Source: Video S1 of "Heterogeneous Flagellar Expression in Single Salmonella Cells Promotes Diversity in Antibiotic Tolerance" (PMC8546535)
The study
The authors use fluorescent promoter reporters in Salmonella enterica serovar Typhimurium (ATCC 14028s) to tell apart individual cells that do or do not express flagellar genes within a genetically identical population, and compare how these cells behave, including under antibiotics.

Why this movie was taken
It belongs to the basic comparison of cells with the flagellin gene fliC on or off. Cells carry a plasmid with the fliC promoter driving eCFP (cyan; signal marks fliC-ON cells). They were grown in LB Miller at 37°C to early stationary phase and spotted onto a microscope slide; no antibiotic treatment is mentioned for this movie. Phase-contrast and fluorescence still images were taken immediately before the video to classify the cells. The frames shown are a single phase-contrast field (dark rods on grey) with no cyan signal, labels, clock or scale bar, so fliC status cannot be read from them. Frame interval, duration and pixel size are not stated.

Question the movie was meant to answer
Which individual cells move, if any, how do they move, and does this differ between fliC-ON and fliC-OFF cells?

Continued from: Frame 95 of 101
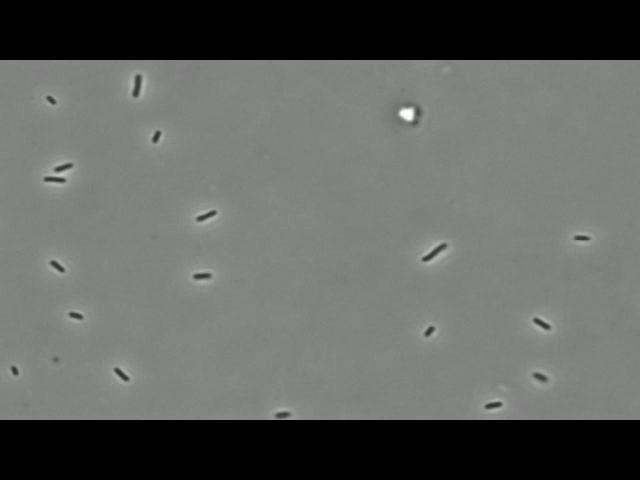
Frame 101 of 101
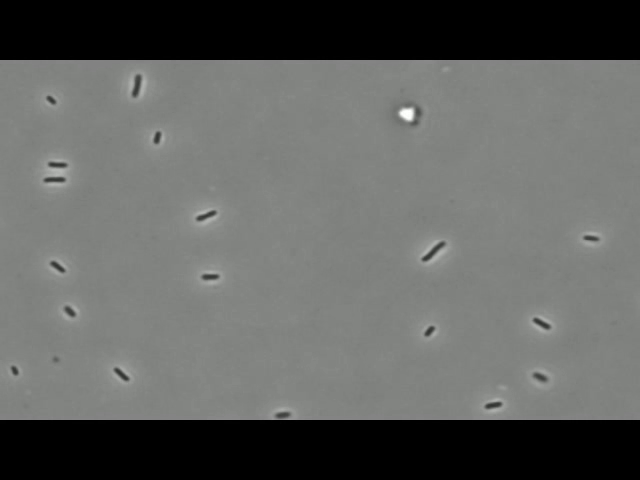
The four swimmers are still propelling themselves as the movie ends. The top-centre rod slides past its attached neighbour for about a third of a body length without sticking. Its axis swings 20–25° to lie nearly parallel while the gap widens slightly, so ordinary wobble fits, although hydrodynamic alignment could contribute. The left-edge cell and the shorter rod across the gap run about 0.5 and 0.6 of a body length without tumbling.

The lower-edge cell covers about half a body length while its axis steepens by 30° and its path turns upward again. This reversal of the last bend supports a wide, perhaps helical, path over lasting tumble turns.

The rod left of centre stays put. The small bystander turns another 10°, still the same way, and the longest rod another 5° around its held pole, so both remain only loosely attached. The four swimmers among about eighteen cells are probably flagellin producers, though *Salmonella* can build filaments from FliC or FljB (PMC7072241). Whether the rest are *fliC*-OFF, attached or stalled needs the reporter images.

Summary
Genetically identical *Salmonella* can differ in whether they transcribe *fliC* and build filaments. Those with working, proton-driven motors bundle the filaments and swim, while others drift or stay attached. Four of about eighteen rods swam here. The top-centre rod and the shorter rod across the gap moved from frames 1–5 to 101 in opposite directions, covering about 10 and 14 body lengths. The left-edge cell entered by frame 12 and ran about 9.5 lengths between frames 29 and 101, its course bending gently by about 25°. These three tilted repeatedly, as expected of body wobble, but never clearly tumbled. The lower-edge cell appeared by frame 19, slid along an attached neighbour (44–55), separated (59) and tipped end-on (71–74). It then travelled a bending path, perhaps helical, with wide body swings. The rod left of centre moved a little over one body length, mostly in frames 25–38, stalled from frame 44 and then kept turning slowly about one held pole. Of the other thirteen, four also turned or pivoted and nine held nearly still.

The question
The movie answers this partly. Which cells move, and how, is clear: opposite headings rule out simple flow, and comparing frames 1, 29, 55 and 101 shows four sustained swimmers. Three run smoothly; the fourth (frames 44–101) swings widely and bends its course. The rod left of centre is ambiguous, with brief travel in frames 29–38. Whether movement differs between *fliC*-ON and *fliC*-OFF cells is not answered, because no reporter signal is shown. Swimming suggests flagellin production, although the filament could be FliC or FljB (PMC7072241), and non-swimming cells could be OFF, attached or stalled. Matching the preceding fluorescence still to these cells is essential.

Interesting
1. Five of fourteen non-swimmers were not rigidly attached. The rod left of centre had a net turn of roughly 160°, a rod on the left about 100°, and the small bystander about 120° one way after frame 29. The rod near the right side swung about 70° (44–65) and then nearly stopped, as if its free end had stuck. The longest rod, still until about frame 58, then pivoted about one pole, 10° one way and 26° back. The first three turned further in one direction than random steps of the same size usually would, so Brownian turning alone looks less likely; a tether, weak motors or local flow could contribute. The turning is certain, its cause not. Tracking at known frame rate, filament staining and a proton uncoupler would separate these.

2. The three smooth swimmers covered similar distances per frame, within about 15%, although their bodies differed in length by about a third. In *E. coli*, swimming speed is reported to stay constant across body lengths because longer cells carry more filaments, whose extra thrust offsets their extra drag (PMC11539103). The same may hold here, but with three cells confidence is low. Speed could be compared with *fliC* reporter brightness and stained filament number.

3. The lower-edge cell swung far more widely than the others and was end-on at frames 71, 72 and 74. An off-axis or poorly formed bundle is plausible; tumbling or nearby glass remain possible. Confidence is moderate for unusual swimming, low for cause. High-speed imaging of labelled filaments, including in smooth-swimming *cheY* mutants, would test this.

